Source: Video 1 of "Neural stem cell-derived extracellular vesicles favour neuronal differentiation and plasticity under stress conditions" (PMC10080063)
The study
The authors purify extracellular vesicles (EVs) released by cultured neural stem cells (NSCs) from embryonic day 13 mouse cortex, add them back to NSCs, and test their effect on proliferation and differentiation in control, oxidative stress and inflammatory conditions.

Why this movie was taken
It follows labelled EVs after they are added to NSCs. EVs were mixed with the red membrane dye DiI (banner: 1 hour, 37°C; Methods: 30 min, room temperature), added to NSCs and imaged immediately by live confocal microscopy. Left column: "NSC + EVs". Right column: "Negative control", whose composition is not explained in the available text. Top row: transmitted-light view of the cells, which looks the same in the first and last frames and may be a still. Bottom row: red DiI fluorescence. No clock, frame interval or scale bar is given.

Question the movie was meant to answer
Where is the red DiI signal relative to the NSCs over time, and does it differ between the two columns?

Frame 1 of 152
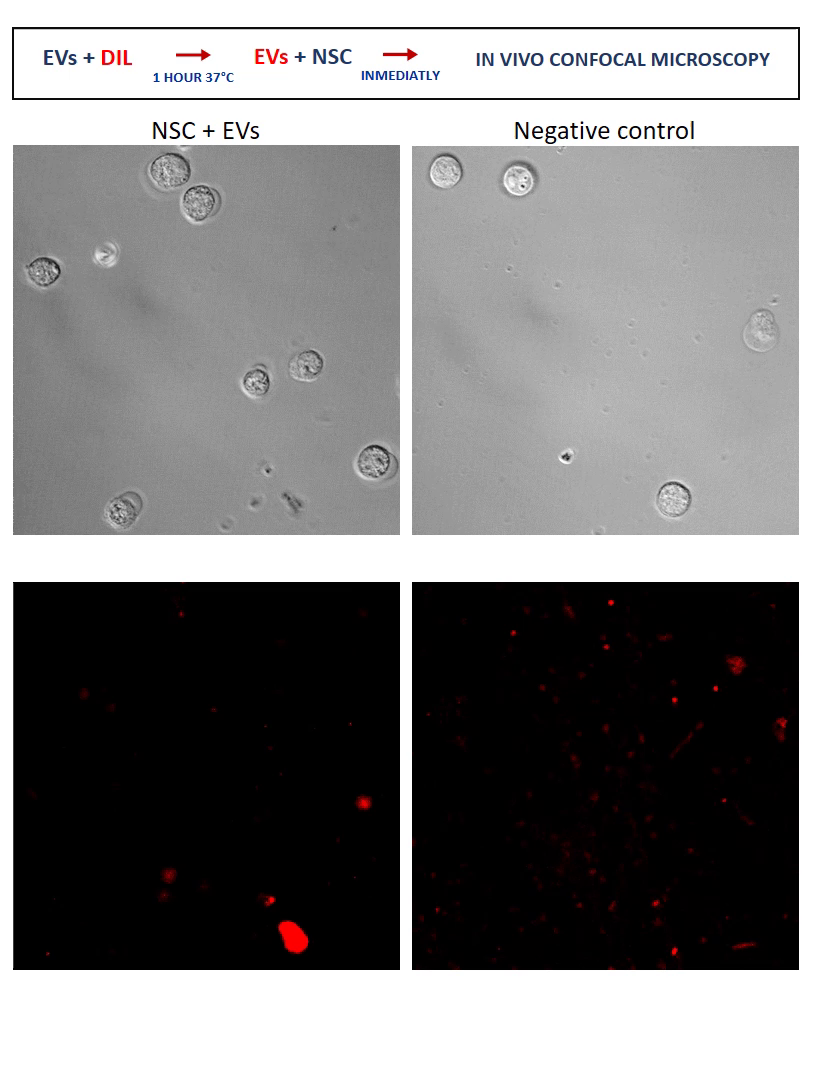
Neural stem cells from embryonic cortex release extracellular vesicles, membrane-bound packets of protein and RNA typically tens to hundreds of nanometres across. In other cells, such vesicles bind the surface and then signal from there, fuse, or enter by endocytosis. Here they carry DiI, a lipophilic dye that fluoresces strongly once inserted in membrane, so the experiment asks whether labelled membrane accumulates on or in the NSCs. DiI reports lipid rather than vesicle identity: it also forms aggregates and can transfer to other membranes.

At the start, the NSCs are mostly isolated, rounded cells, as expected of dissociated cells not yet spread, and they are essentially unlabelled. If the transmitted and fluorescence views are aligned, most cell positions in the EV column are dark, with only a point of DiI near the upper pair. The brightest, saturated signal instead coincides with irregular debris, probably dye-loaded membrane fragments or aggregate. Other patches lie in cell-free medium and are too large to be single vesicles.

The negative control contains even more DiI specks, scattered mostly between cells, with a few at cell edges. It is therefore not dye-free; free-dye aggregates are one possibility. DiI particles alone cannot yet be equated with EVs, and uptake is not evident.

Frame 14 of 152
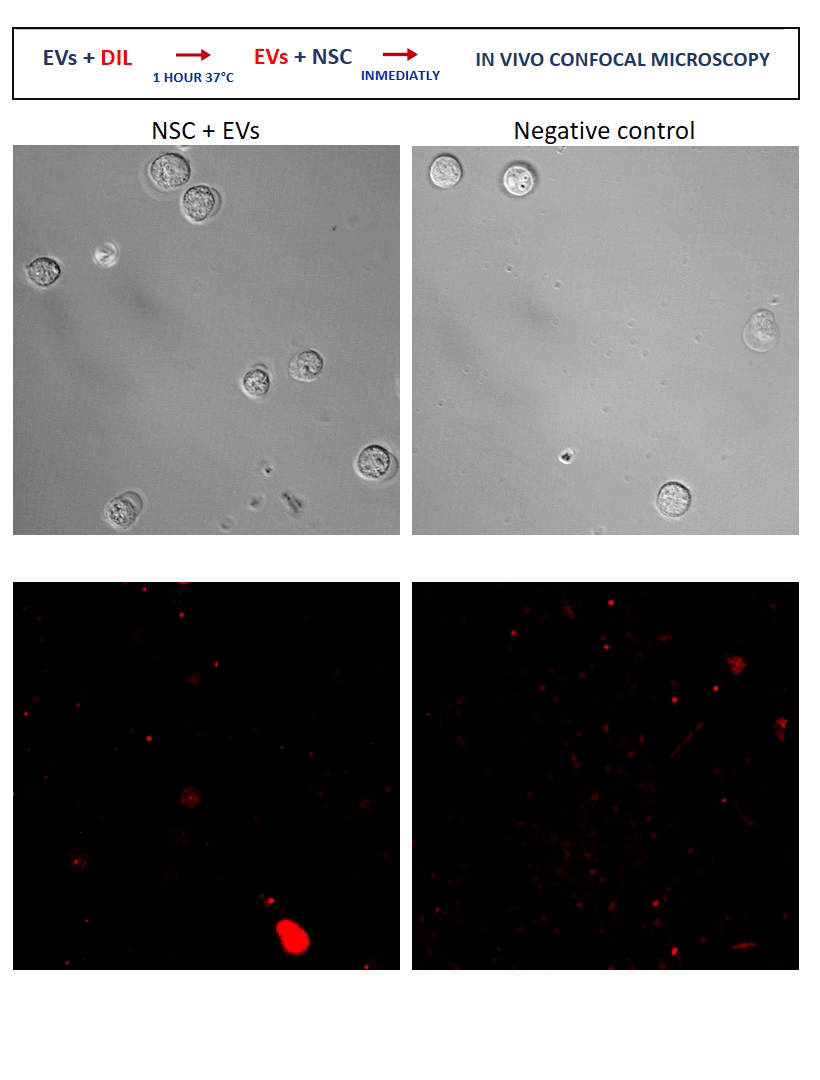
DiI-labelled particles now move through the medium around the NSCs, and some begin to touch cells without yet labelling them. In the EV column, many bright points appear after the first few frames and occupy a different set of positions each time, as expected of suspended particles that diffuse or drift through a thin confocal section. Their sudden arrival probably reflects mixing or settling rather than anything the cells do.

Two contacts matter most. The point on the upper pair of NSCs stays in place and has roughly doubled in peak signal, so it may be bound there and gathering more dye, though stillness does not show internalisation and the debris is equally fixed. At frame 10 another particle lies on the outer edge of the right-hand NSC of the middle pair, if the views are aligned; by frame 14 only a faint trace is left there, and the rest of that cell's edge is dark. It may have touched and left, moved out of focus, or lost dye to the cell.

The two broad patches fade while new ring-like discs appear in cell-free medium, which suggests particles leaving and entering focus. Some patches I called too large for single vesicles may therefore be enlarged by defocus. In the negative control the DiI specks do not move at all: that panel is probably a held image.

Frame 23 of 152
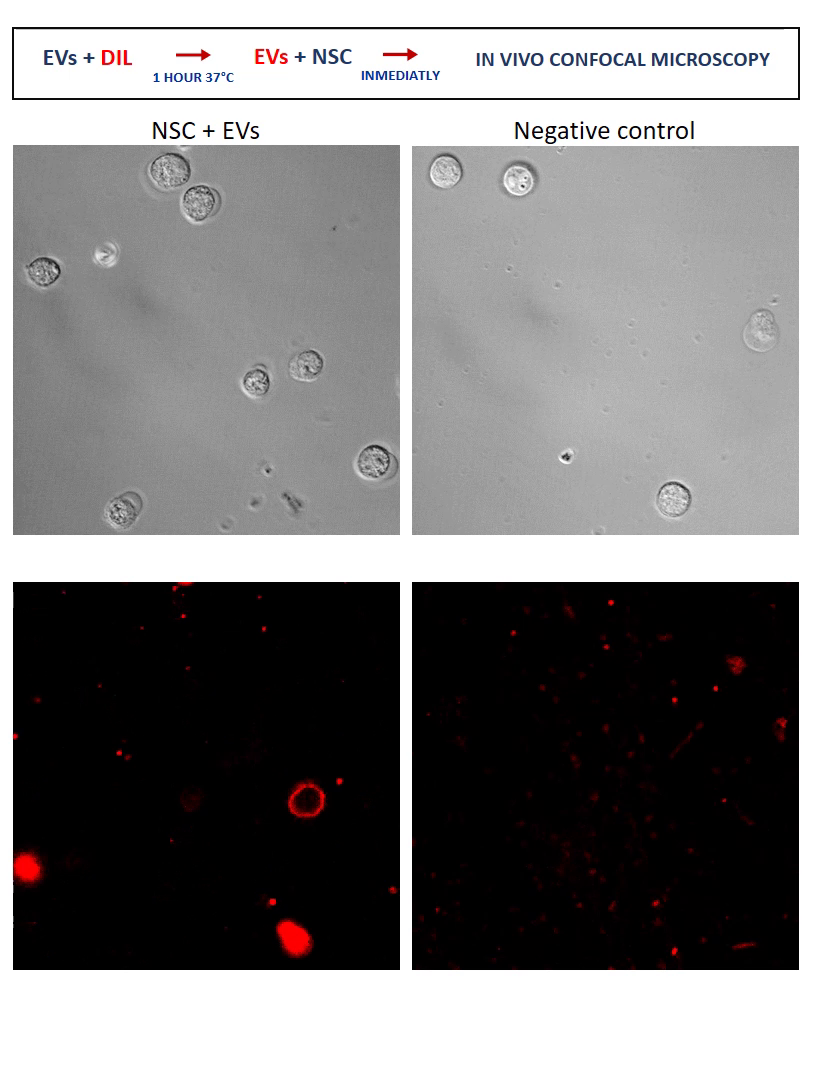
One NSC now carries DiI around its whole edge: the right-hand cell of the middle pair. The ring follows that cell's outline, including the pale lobe beside its granular body, so it is the cell's surface and not one of the discs seen in cell-free medium; the match also supports the alignment of the two views. At frame 19 the rim is faint and uneven, with one bright spot on the edge where a particle lay at frame 10 and another at the top of the cell. By frame 23 it is several times brighter and nearly continuous. The fixed debris stays equally sharp, so a focus shift is unlikely.

A continuous rim around a dark interior suggests DiI spreading laterally in the plasma membrane, rather than vesicles collecting in endosomes. The two spots may mark contact sites that supplied dye, but fusion and simple dye transfer would look alike. One small EV has far too little membrane to label a cell this brightly, so many vesicles or a dye-rich aggregate probably delivered it.

The neighbouring NSC remains dark, which argues for local delivery or a difference in that cell's membrane, not uniform staining. However, an object cut off by the edge of the field above the upper pair, possibly another cell, has also been gaining DiI and brightens sharply now. A saturated body also appears in cell-free medium, probably drifting aggregate. The control panel still shows its held image.

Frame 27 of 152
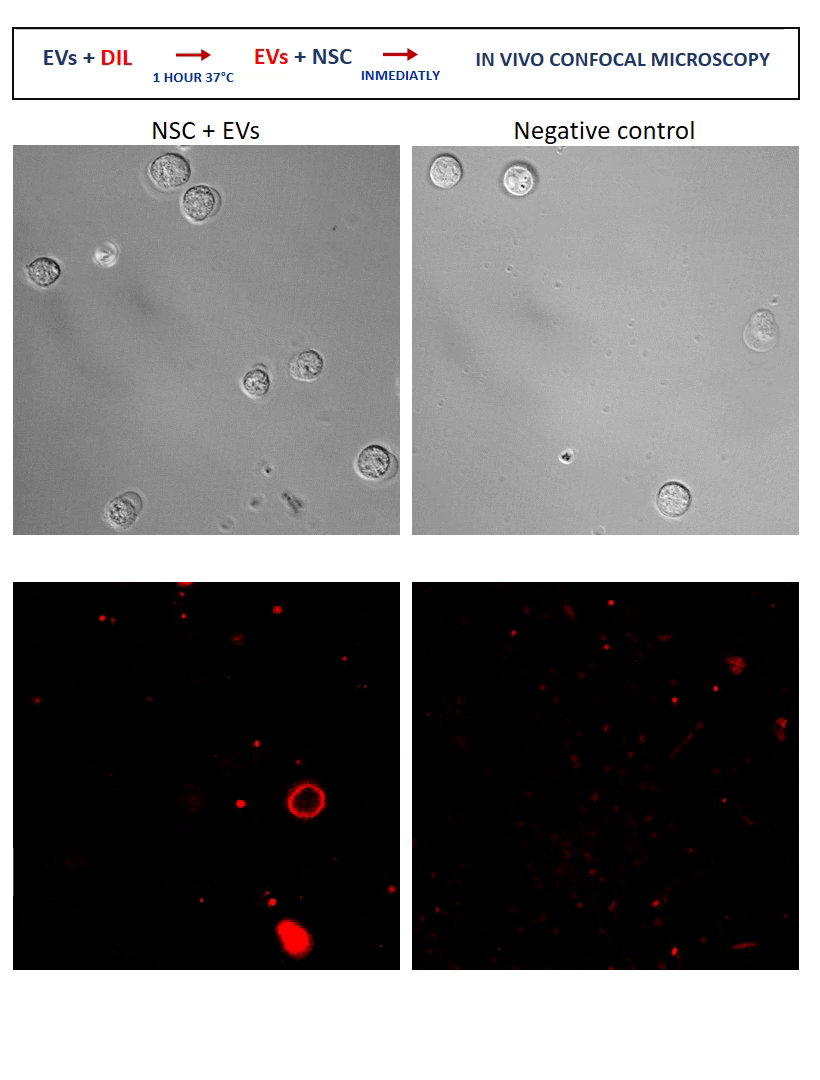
The labelled NSC keeps its DiI and gains more, which supports stable incorporation into the cell surface rather than a particle passing through focus. Its rim stays in place and is slightly thicker and more even, and the cell's overall signal is up by about a fifth, while most particles around it occupy new positions and the saturated body in the medium has gone. The evening-out fits lipid dye mixing laterally within one continuous plasma membrane, but mixing alone would not raise the whole cell's signal, so dye is probably still arriving.

The interior holds only a weak haze, about an eighth as bright as the rim, with no distinct spots that would suggest labelled endosomes. The haze and the glow just outside the rim have risen by a similar factor, as light spilling from a brighter surface would. The neighbour is still unlabelled, even with a bright particle now close to its edge, so proximity alone has not produced visible transfer here.

If the views are aligned, DiI points persist on the upper NSC where it faces its partner and at the edge of the lower right-hand NSC, and a weaker one lies within the outline of the far-left NSC. All are probably attached to cells, without the dye spreading around them. The control panel is still held.

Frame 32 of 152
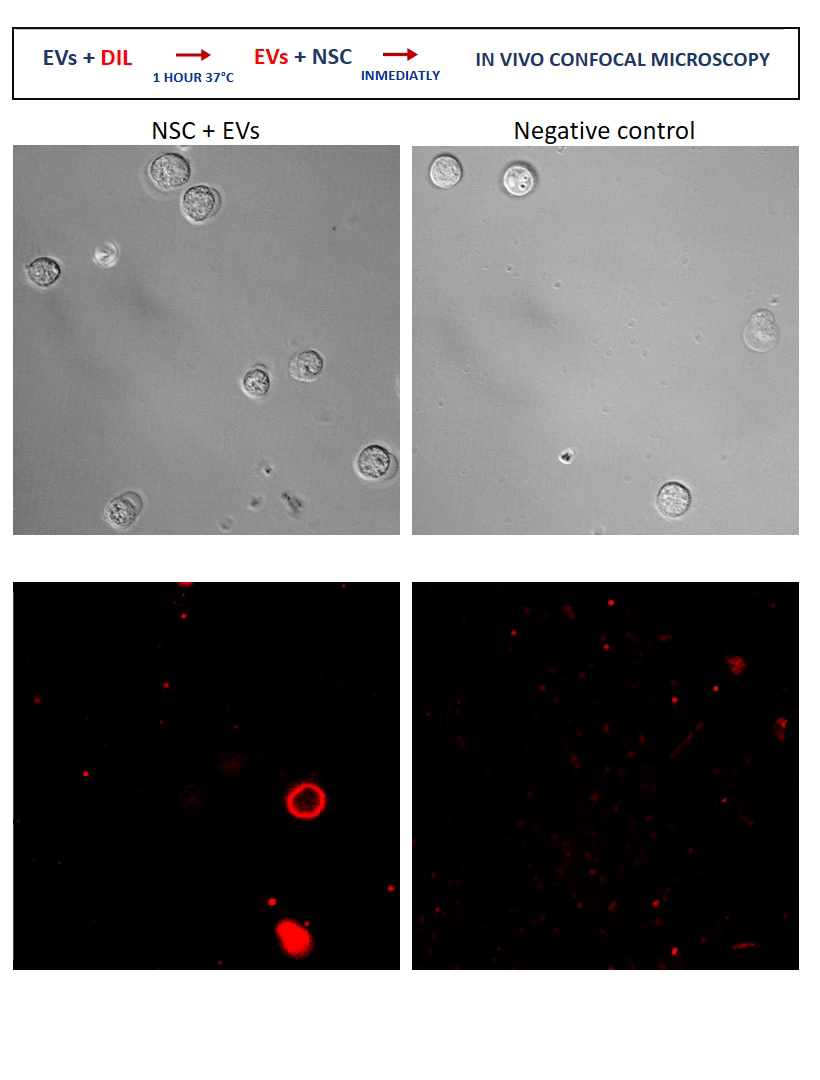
The labelled NSC is still gaining DiI at its surface. Its rim is clearly brighter and thicker, and the cell's overall signal has risen by nearly a third, while points fixed elsewhere have changed much less, so a general gain change is unlikely. Dye must be arriving from more particles, from dissolved or undetectably small sources, or by spreading from parts of this cell's membrane outside the focal plane.

Faint grains now show inside the ring, but they remain far weaker than the rim. They could be early endocytosed membrane. Yet the interior has brightened by about the same factor, one and a half, as the glow just outside the cell, so light from the cell surface above, below or beside the focal plane explains it more simply.

The bright particle beside the neighbouring NSC has gone and that cell remains dark, so a brief approach left no detectable dye. Points persist at the upper pair, the lower right-hand NSC and, if the views are aligned, the far-left NSC, probably bound without spreading. The control panel is still held.

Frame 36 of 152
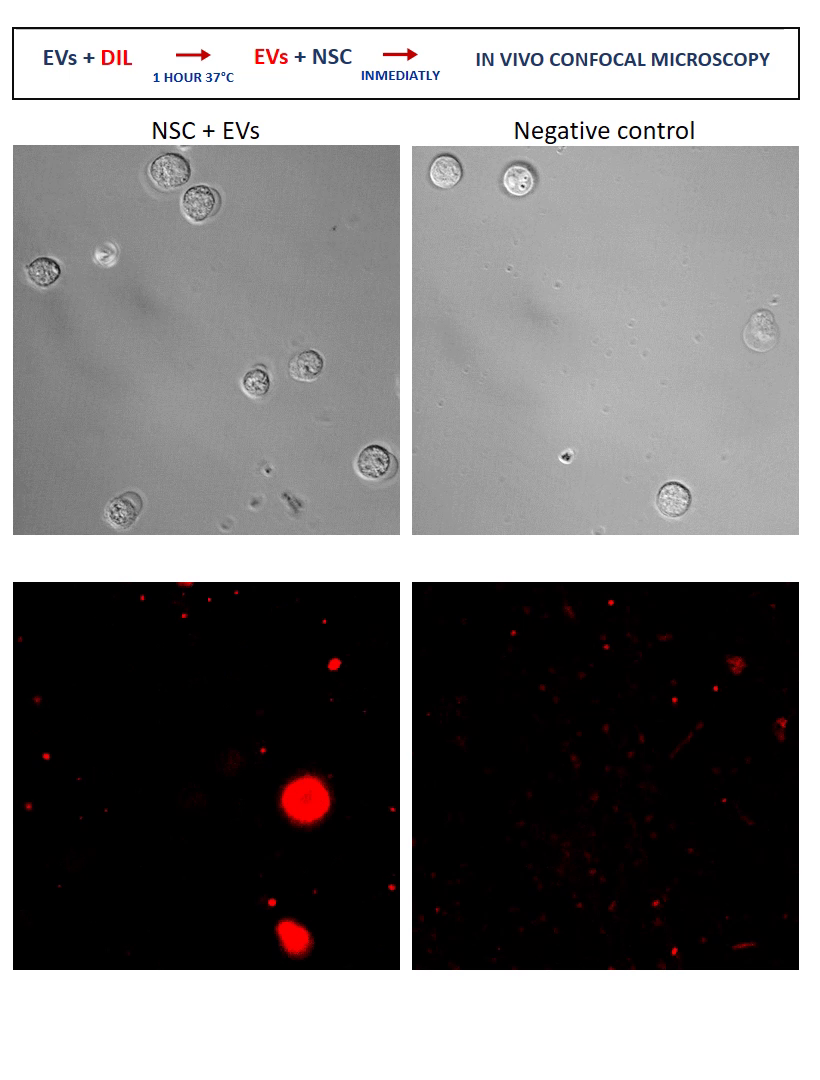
The labelled NSC brightens abruptly and now appears as a filled body instead of a ring. Signal saturates nearly the whole profile, leaving only a small, slightly dimmer centre. The debris and fixed points have not brightened or widened to match, arguing against a general focus or gain change: the jump belongs to this cell.

Filling does not prove that DiI has moved inside. At frame 32 the interior already glowed at about an eighth to a sixth of the rim, so a rise of roughly seven- to tenfold in the same surface-weighted pattern would saturate the centre too, leave it slightly dimmer, and widen the profile much as seen. One possibility is therefore a sudden large delivery of dye to the cell surface, for example from an aggregate. The other is that the plasma membrane lost integrity and dye reached internal membranes such as the ER; swelling of a dying cell could also add to the width, which is over a quarter greater. Endocytosis normally builds up separate spots, and none were distinct before this jump, but without a viability marker or frame interval rapid uptake cannot be excluded either.

The neighbouring NSC remains dark despite more particles in the medium, so among NSCs fully in view this is one cell's response. The control panel is still held.

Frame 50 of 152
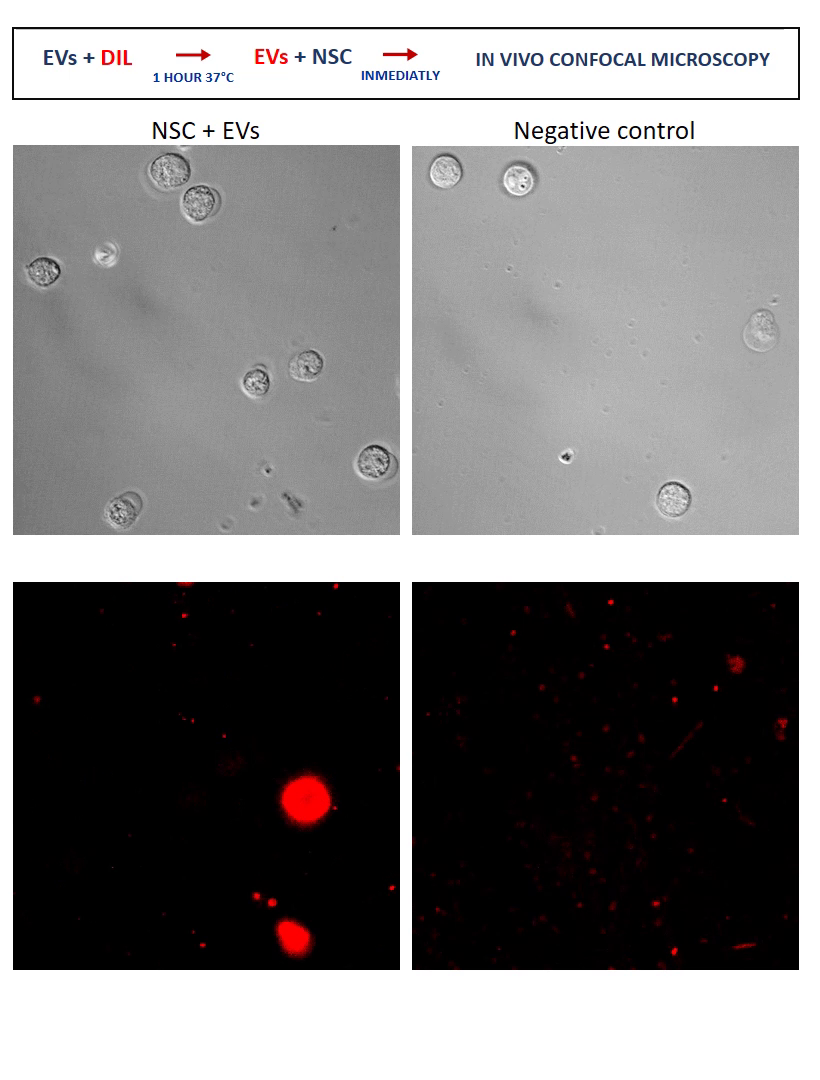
The labelled NSC holds its heavy DiI load, with only slight further gain. The dimmer centre shrinks a little, while the profile is practically no wider than before, so I see no continuing swelling, blebbing or rupture. That weakens swelling as support for membrane failure, although a permeabilised cell can keep its outline. Retention fits dye partitioned into the cell's lipid membranes, but the signal is saturated, so further uptake, a slow loss or an unlabelled nucleus would be hidden, and surface and internal dye still cannot be told apart.

A small particle now sits against this cell's edge, possibly bound. It cannot be called attached yet: after one rearrangement at frame 40 even the suspended particles stay exactly in place, so the EV panel is probably repeating one image, and this stillness tells us little.

The neighbouring NSC remains dark. Points persist at the upper pair, the far-left cell and the lower right-hand cell without spreading, so among NSCs fully in view heavy labelling is confined to one. The control panel, held until now, refreshes at frame 50, but no particle arrives there and no control cell gains dye.

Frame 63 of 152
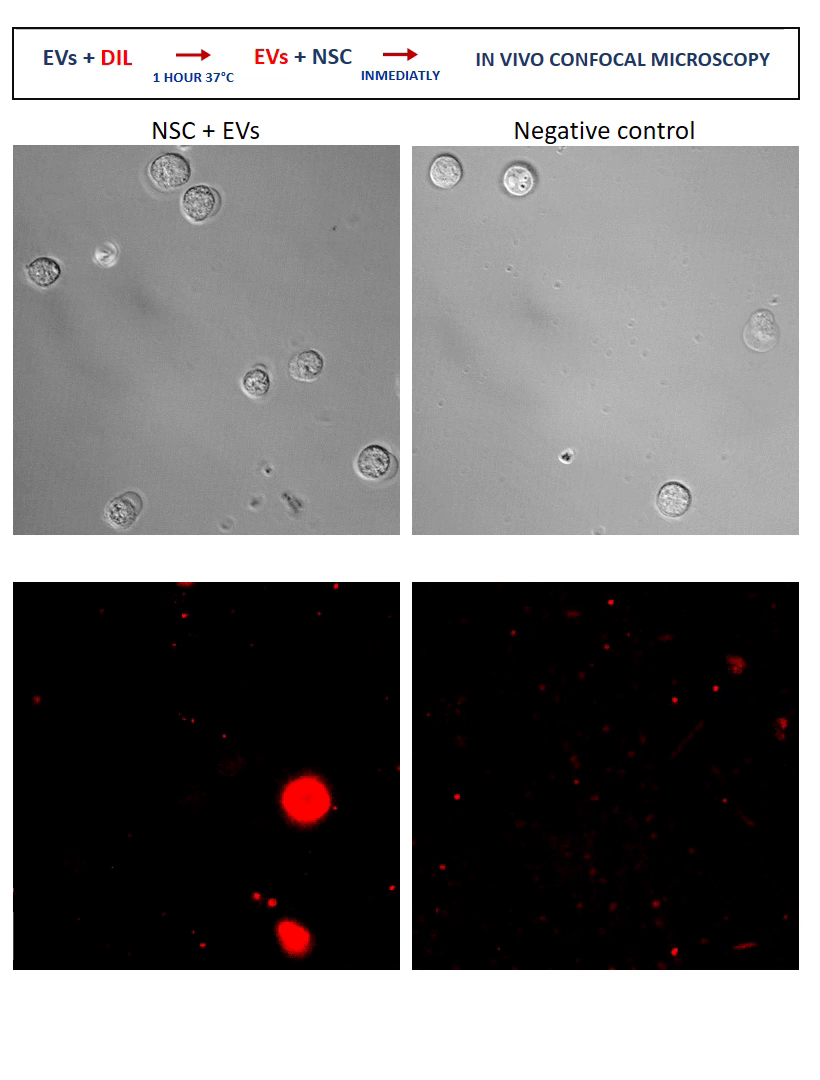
The negative control cells remain without a DiI rim or fill while dye particles around them begin to change. If the views are aligned, DiI at the control NSCs is limited to a bright point on the edge of the lowest cell, a fading point at the edge of one upper cell, and a patch beside the right-hand cell, close to debris. A particle appears briefly in the medium at frame 54, and two others arrive in cell-free areas at frame 58 and stay, perhaps by settling. Most bright specks keep their places, probably stuck to the substrate, while many faint ones dim, which could be bleaching or slight focus drift.

The control panel was held on one image while the EV images advanced, so its earlier stillness was no evidence of absent uptake. It now advances while the filled NSC and every particle in the EV column stay exactly as before. The two series are therefore being shown one after the other, and frames cannot be matched between columns. Because the EV image is held, I cannot judge retention, further entry or survival.

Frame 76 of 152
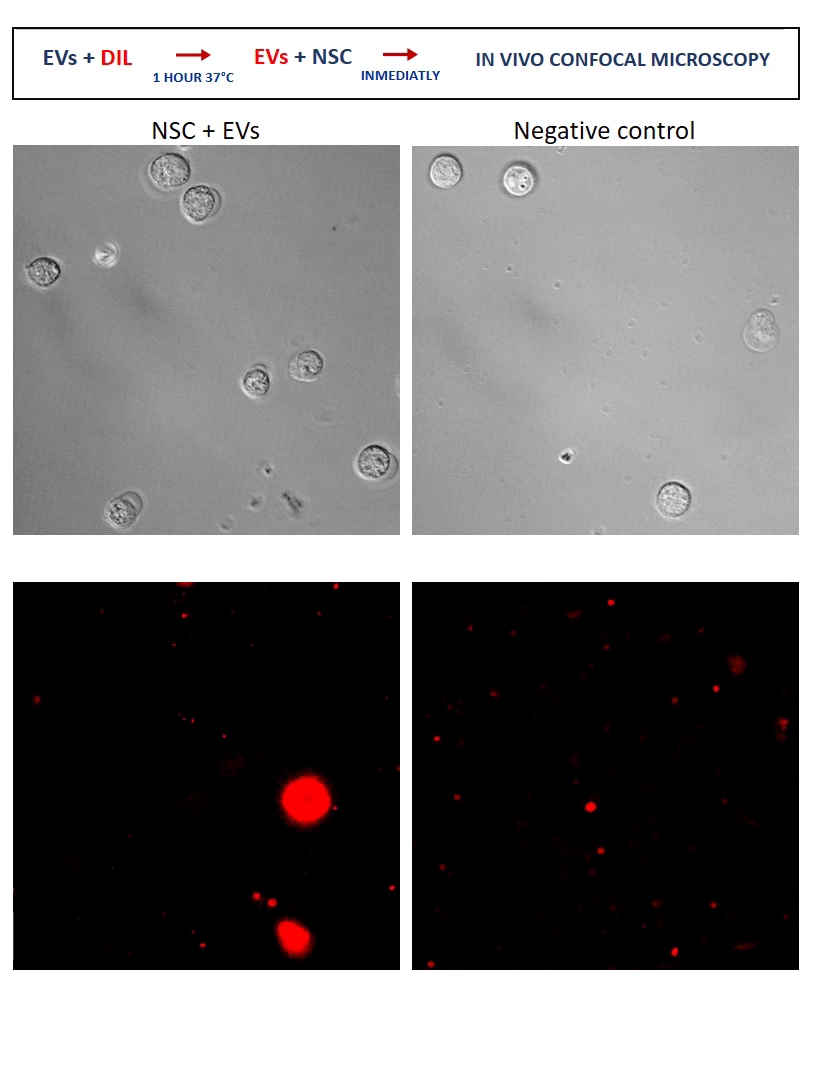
The negative-control NSCs still show no DiI rim or fill, although dye particles keep arriving around them. If the views are aligned, the new particles lie in cell-free areas. Most stay put once they appear, as expected of material settling onto the substrate. The newest and brightest appears abruptly and looks too large to be a single EV, so it is probably an aggregate or a cluster.

Older specks and the patch beside the right-hand NSC dim in place, while new arrivals are sharp and bright. That favours bleaching of stuck dye over the focus drift I also offered. The point near the lowest NSC's edge persists without its dye spreading around that cell.

Unlabelled control cells are only weak evidence against uptake. These few rounded cells cover little of the substrate, so most settling particles would miss them, and only one NSC filled in the EV column. That column's image is still held and adds nothing new.

